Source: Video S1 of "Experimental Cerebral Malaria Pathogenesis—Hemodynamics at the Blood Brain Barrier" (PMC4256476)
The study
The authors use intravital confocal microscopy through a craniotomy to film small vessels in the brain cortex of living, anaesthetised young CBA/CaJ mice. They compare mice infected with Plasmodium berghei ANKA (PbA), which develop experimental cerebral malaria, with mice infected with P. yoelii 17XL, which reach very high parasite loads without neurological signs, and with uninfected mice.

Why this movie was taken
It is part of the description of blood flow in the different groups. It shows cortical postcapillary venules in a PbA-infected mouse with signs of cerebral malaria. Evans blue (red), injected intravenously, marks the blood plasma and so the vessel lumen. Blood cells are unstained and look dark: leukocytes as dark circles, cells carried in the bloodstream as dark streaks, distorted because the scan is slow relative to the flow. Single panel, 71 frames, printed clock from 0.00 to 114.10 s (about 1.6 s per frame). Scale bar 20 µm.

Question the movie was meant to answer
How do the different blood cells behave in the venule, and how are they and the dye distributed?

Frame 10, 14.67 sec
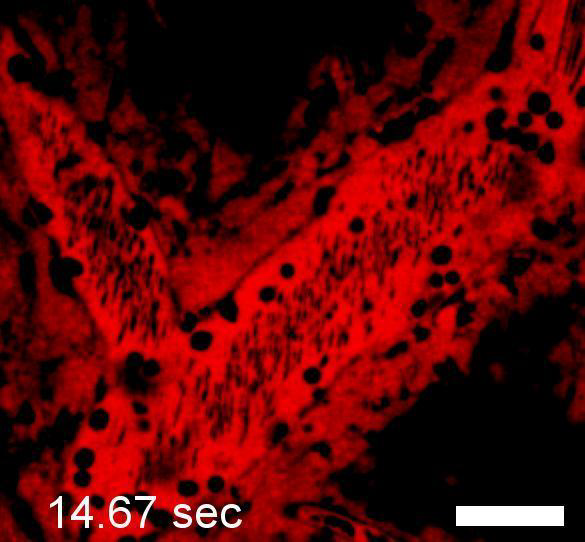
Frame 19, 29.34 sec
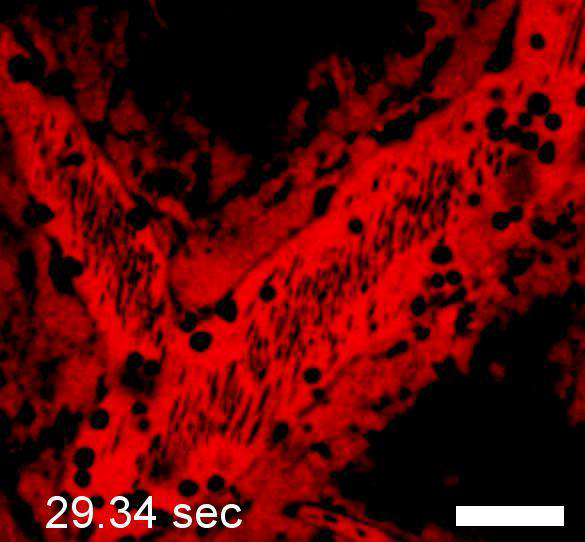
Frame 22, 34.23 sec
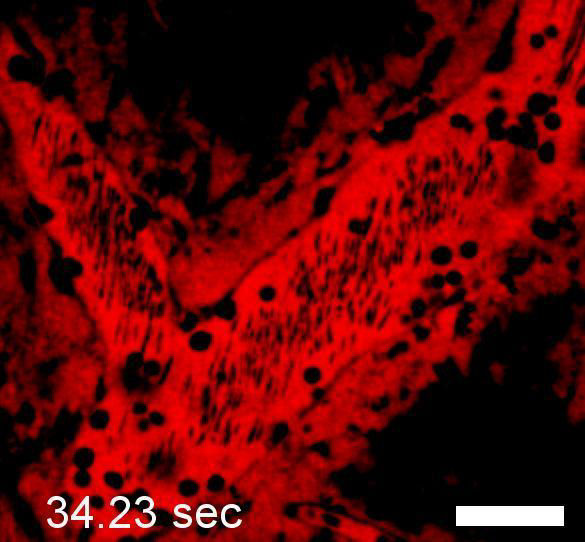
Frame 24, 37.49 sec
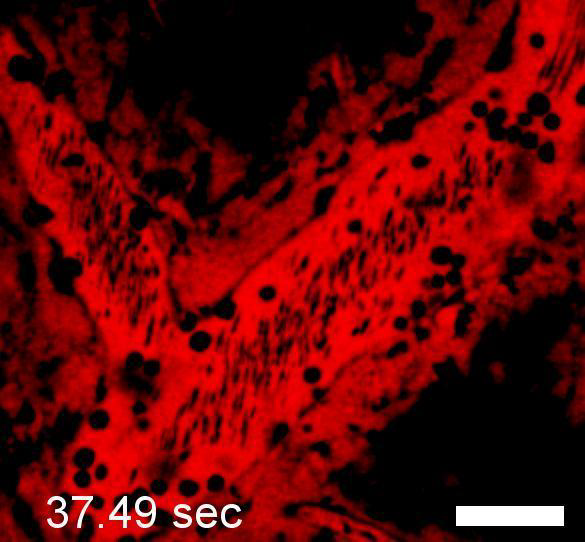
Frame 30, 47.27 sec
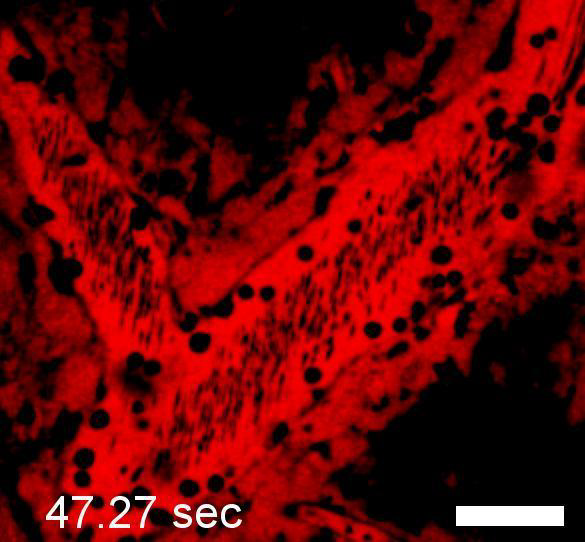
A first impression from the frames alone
Successive leukocytes are delayed at the same two attached cells, then released in a jump. Seen: different rollers touch the same attached leukocyte around frames 7, 11, 17, 29, 33, 41-42, 47 and 50-51, then leave. Several next appear beside the junction cell about 11 µm on. None becomes attached there. Established: attached leukocytes can support secondary tethering and disturb nearby flow. Inference: they may act as serial brakes that lengthen leukocyte contact with activated endothelium without adding arrested cells. Steric obstruction, sheltered flow, leukocyte-leukocyte bonds and a sticky endothelial patch are not separated, and identity across 1.6 s intervals is inferred.

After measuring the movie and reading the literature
White cells brush one stuck cell, rarely delayed
Ten white blood cells rolling along an inflamed brain vein brushed past the same stuck cell and left; three clearly lingered there and up to four more may have paused for under a second, but six had already slowed on bare wall, and no repeated stop was shown at the second cell.

The tests that would establish the cause cannot be run here: frames are 1.6 s apart, the attached cell never leaves, and nothing marks flow or adhesion molecules. What follows is a description of one wall in one vessel.

In a cortical venule of a mouse with cerebral malaria, ten leukocytes rolled in single file along the upper wall. The first reader proposed that an attached cell (A1) and then a junction cell each hold successive rollers and release them.

The contact is real. All ten rollers were seen beside A1, all ten left, and none attached. They side-stepped it by about 0.9 µm. The field did not drift.

The delay at A1 is real for some. Three of ten moved only 3-8 px in a frame beside A1; two clearly did not slow. Six of six early rollers had already slowed on bare wall before contact, to about 25 px per frame, from 53-89 px while passing an earlier attached cell (A2) that gave no delay. So slowing does not need an attached cell. Against that reading, the four late rollers were not slow on bare wall (41-59 px) and lost speed only on the step reaching A1, which would fit a hold of 0.6-0.9 s there. Two of the clearly delayed rollers also left faster than they had arrived. A brief steric hold at A1 is therefore plausible, but not for every roller. A2 lies further off the lane, so it is a weak control.

The second brake is not supported. Six of ten rollers are first seen short of the junction cell by about 0.4-2.4 µm, and only one is later seen touching it. The five that came directly from A1 each moved 59-64 px wherever they started, which is ordinary rolling speed sampled at intervals, not a stop.

On the opposite wall, steps touching attached cells and free steps had the same median speed, though single pauses occur in both. Step length after A1 grew as another wall cell withdrew from the lane (3 early versus 5 late); this is post hoc.

Four other movies do not show or cannot test it. The source paper says leukocytes roll, crawl and attach in this zone and that arrested cells hinder blood flow; its figures examined do not treat roller-to-cell contact. The nearest opened paper, PMC4102563, reports slower monocyte rolling in this disease.

Conclusion: repeated contact confirmed; a brief delay at one attached cell supported for some rollers; serial braking not supported; mechanism untested.

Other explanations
1. A1 alone as a brief steric brake (about 25% as the main cause in most rollers). For: 3 of 10 clear delays, 4 of 10 further possible holds of 0.6-0.9 s, side-step p=0.007, faster exit in T5 and T6. Against: 6 of 6 early rollers slow before contact; T3 and T4 not delayed; no delay at A2.
2. Serial brakes at A1 and then J, as claimed (about 5%). Against: only 1 of 10 seen in contact with J; constant step past A1 (n=5).
3. Leukocyte-leukocyte bonds (under 5%). 0 of 10 captured; no molecular label, so untested.
4. Sheltered flow at A1 (about 5%). Slowing of early rollers begins 10-16 µm upstream, too far for a 3-4 µm obstacle (inference); flow not measured.
5. Exit step controlled by the wall cell at s=338, which shrank out of the lane (area about 600 to 250 px). Last steps leaving A1: 22, 29, 26 px in 3 of 3 early rollers versus 59-64 px in 5 of 5 later ones. Post hoc and confounded with time.
6. Identity error: low for isolated rollers, possible in the group of four at frames 43-52, which includes the evidence for late holds.

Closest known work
Nearest opened: PMC4102563 (passages read), two-photon imaging of PbA brain vessels: counts rolling and adherent monocytes; rolling speed falls with disease. Same: leukocytes rolling among many adherent ones in ECM vessels. Differs: no slow-down tied to a position or neighbour in the passages read.
PMC3281875 (passages read): in vitro and modelled flow around attached leukocytes and tumour cells; approach, collision and detachment change local shear. Differs: in vitro, tumour cells.
PMC4256476 (source).
PMC3118350 (abstract only): leukocyte accumulation in brain vessels in PbA infection.
Secondary capture and hydrodynamic interaction between rolling leukocytes are known to me as established fields, but searches did not return the primary papers, so they were not read.
Left as new: only a single-site description of repeated transient contact in an ECM venule.

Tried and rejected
Drift and duplicate frames: none. Halt at J: not supported. Generalisation to A2 and the lower wall: not found. My own first reading, a fixed slow stretch for all rollers, was narrowed: it holds for 6 early rollers, not the 4 late ones. Interpolated A1-versus-bare test (p=0.55) judged too contaminated to exclude a brake. Automated detection in S2 found almost no rollers. Plasma flow could not be measured from distorted streaks.

